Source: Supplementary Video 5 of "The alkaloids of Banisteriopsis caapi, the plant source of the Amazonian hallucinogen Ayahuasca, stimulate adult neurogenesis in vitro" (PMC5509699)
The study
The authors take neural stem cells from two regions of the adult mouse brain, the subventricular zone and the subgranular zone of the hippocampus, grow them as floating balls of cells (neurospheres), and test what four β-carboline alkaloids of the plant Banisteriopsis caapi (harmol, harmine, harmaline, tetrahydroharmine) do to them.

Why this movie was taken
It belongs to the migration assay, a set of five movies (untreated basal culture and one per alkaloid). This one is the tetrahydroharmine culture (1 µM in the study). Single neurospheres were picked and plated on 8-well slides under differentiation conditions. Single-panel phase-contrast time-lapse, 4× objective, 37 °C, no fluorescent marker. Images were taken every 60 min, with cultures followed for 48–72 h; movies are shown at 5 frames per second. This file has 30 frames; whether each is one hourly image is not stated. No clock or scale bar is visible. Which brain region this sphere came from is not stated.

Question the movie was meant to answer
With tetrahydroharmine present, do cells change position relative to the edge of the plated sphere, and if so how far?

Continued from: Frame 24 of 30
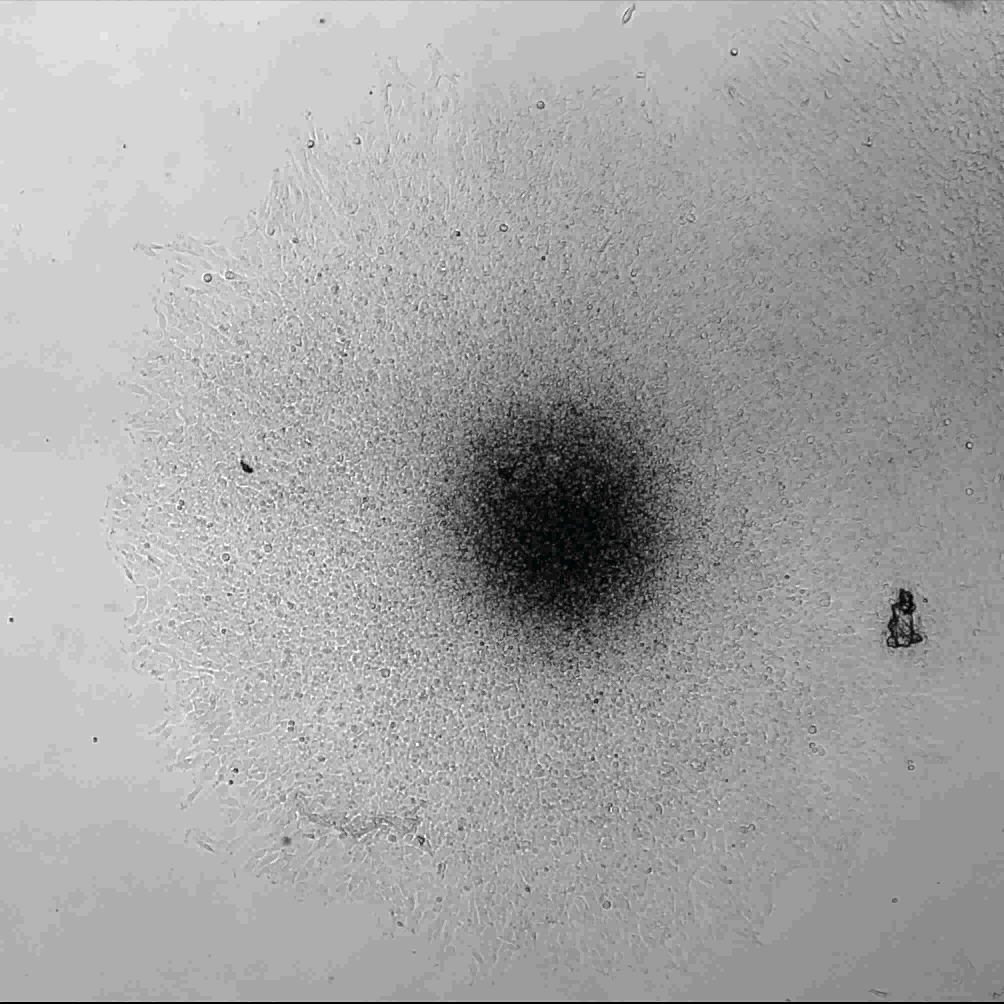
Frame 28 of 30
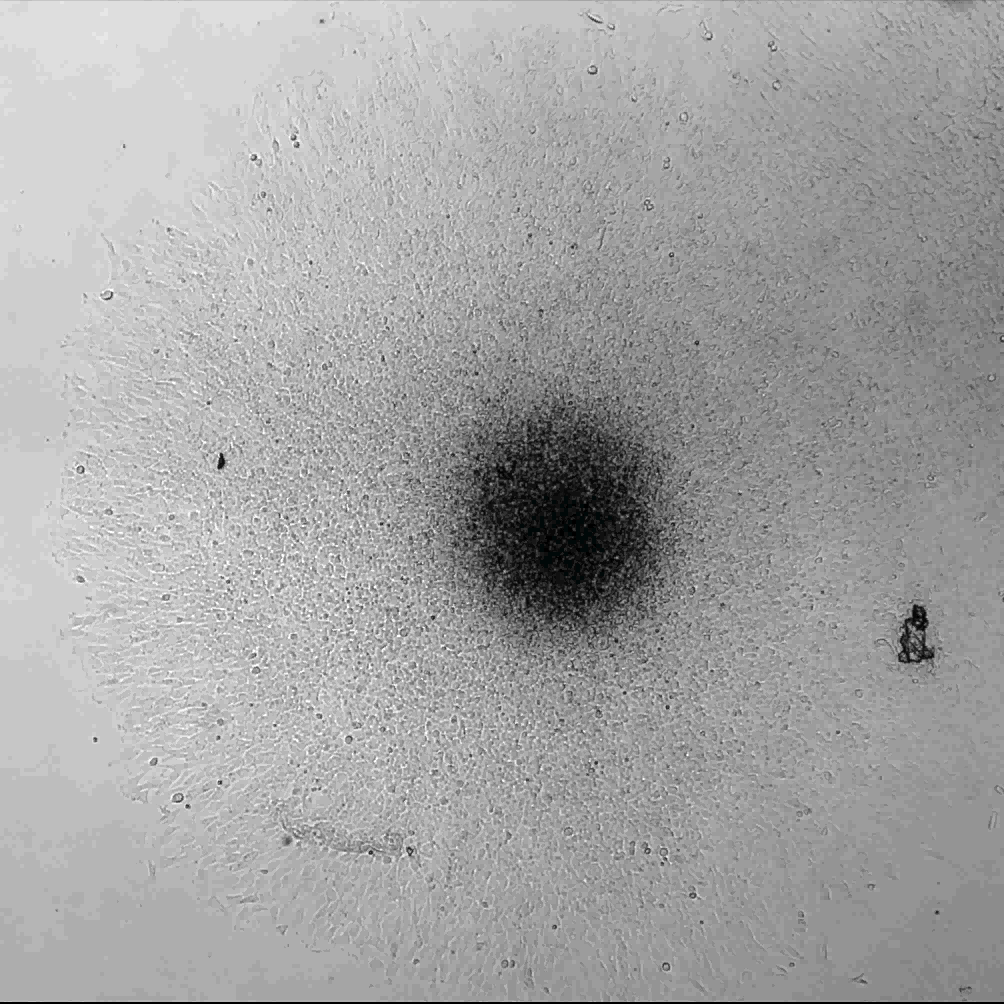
The neurosphere's sheet is still being carried outward as a whole, not only pulled out at its rim. The small tracer now moves a little under half as far as its nearby edge, and the large particle on the opposite side and the embedded fibre each shift outward by somewhat smaller amounts. Three objects moving in different radial directions argue against medium drift and for transport by underlying cells. That weakens my frame 24 inference that stretching had become confined to the rim; the tracer moves unevenly, so short intervals mislead.

The free edge gains about an eighth in radius, at a pace as fast as before or slightly faster. The upper spike reaches the limit of the field, so its later course cannot be followed. A second projection at the upper free side advances early, then stalls as neighbouring cells fill in beside it, so its tip cells did not keep a lasting lead. Radially elongated cells now form a broader outer band, probably combining traction with retained contacts. A few cells sit just ahead of the lower margin, without long-range escape.

The core thins only slightly. The upper and lower fronts now reach the field limits, so full diameter is no longer reliable.

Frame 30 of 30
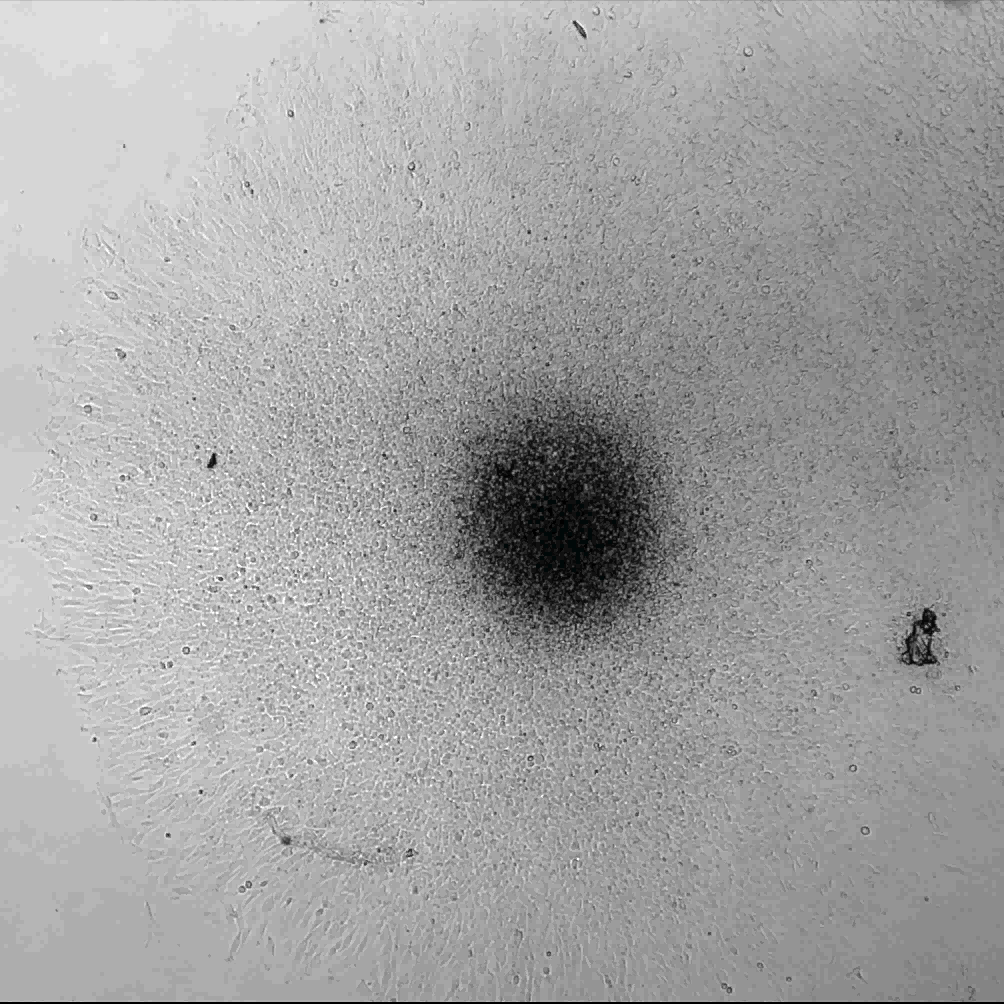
The neurosphere's cells are still migrating outward at the end of the movie. The free edge gains about another twentieth in radius over two steps, a pace close to the previous interval, so the core's supply and the cells' traction are not yet exhausted. Specks on bare substrate stay put while the front closes on one of them, which argues against stage drift.

Inner cells lag: the tracer moves well under half as far as its nearby edge, the large particle less, and the fibre hardly shifts. The broad outward transport I described at frame 28 therefore does not continue evenly, and the sheet keeps stretching. The dense core barely changes, so skirt cells probably supply this short advance.

Radially elongated cells now fill in around the former side projection, and the few just ahead remain close to the sheet.

On the free side the radius has grown nearly fourfold since frame 1, mostly by collective migration. Whether tetrahydroharmine increased that distance requires the untreated culture and replicates.

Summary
A neurosphere converts into a spreading sheet when its cells grip the substrate more strongly than they hold each other. Outer cells probably pull through integrin-linked actin, while the core feeds cells in from above. At frame 1 the cells form a compact ball with blunt rim protrusions. By frame 5 a thin skirt surrounds a shrinking opaque core. By frame 16 a few cells sit detached just ahead of the sheet, which is meeting a neighbouring mass. By frame 24 the free rim has become a fringe of elongated, radially aligned cells, and this band is broader at frame 30.

The free edge is fastest up to frame 8, slows by about a fifth, then keeps a nearly steady pace from frame 8 to the end. The tracer particle lags well behind it, so the outer sheet stretches if the particle follows the cells. The dense core persists but loses roughly 40% of its dark area between frames 5 and 30. If frames are hourly, this took about 29 hours; the interval is not confirmed.

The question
Yes, cells move far beyond the original sphere edge with tetrahydroharmine present. Along the free side, the front gains roughly 2.8 starting radii between frames 1 and 30, so the radius reaches about 3.8 times its initial value. Most of this is collective: frame 16 shows detached cells, but only close to the sheet. Without a scale bar or confirmed interval, I cannot give micrometres or speed, and contact with the neighbour and the field limit leave mainly the free side measurable.

The untreated culture in the companion movie also spreads, with its radius reaching about 3.3 times its start. If both share scale and interval, the tetrahydroharmine front travels about one and a half times as far, and it moves faster even when the two sheets are the same size. The direction fits increased migration, but this is one sphere each, and the untreated sphere starts smaller, rounder, less attached and stays denser. Replicates with matched spheres are needed before crediting the alkaloid.

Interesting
First, the front holds a nearly steady pace after frame 8 although the sheet's area grows more than fourfold and the dark core shrinks only gradually. Rim cells may set the speed, with both core supply and spreading cells covering the new area. Confidence is moderate. Tracking labelled nuclei, with and without blocking division, would separate crawling, spreading and proliferation.

Second, rim cells become elongated and radial by frame 24, while inner cells stay compact and cobblestone-like. The untreated culture's rim also becomes radial late in its movie, so the change needs neither tetrahydroharmine nor a neighbour. It could be tension and reduced crowding, or glial or neuronal differentiation. Staining for GFAP, nestin, doublecortin and N-cadherin, plus traction-force microscopy, would test this.

Third, the two sheets merge without an obvious gap, starting around frames 12–16. Cells facing the neighbour look elongated early, which could suggest an attractive cue. However, the same side looks similar in the harmol culture, where no neighbour lies there, so illumination probably explains much of it. Plating spheres alone or at set distances, under even illumination, and tracking differently labelled spheres would test attraction and mixing.

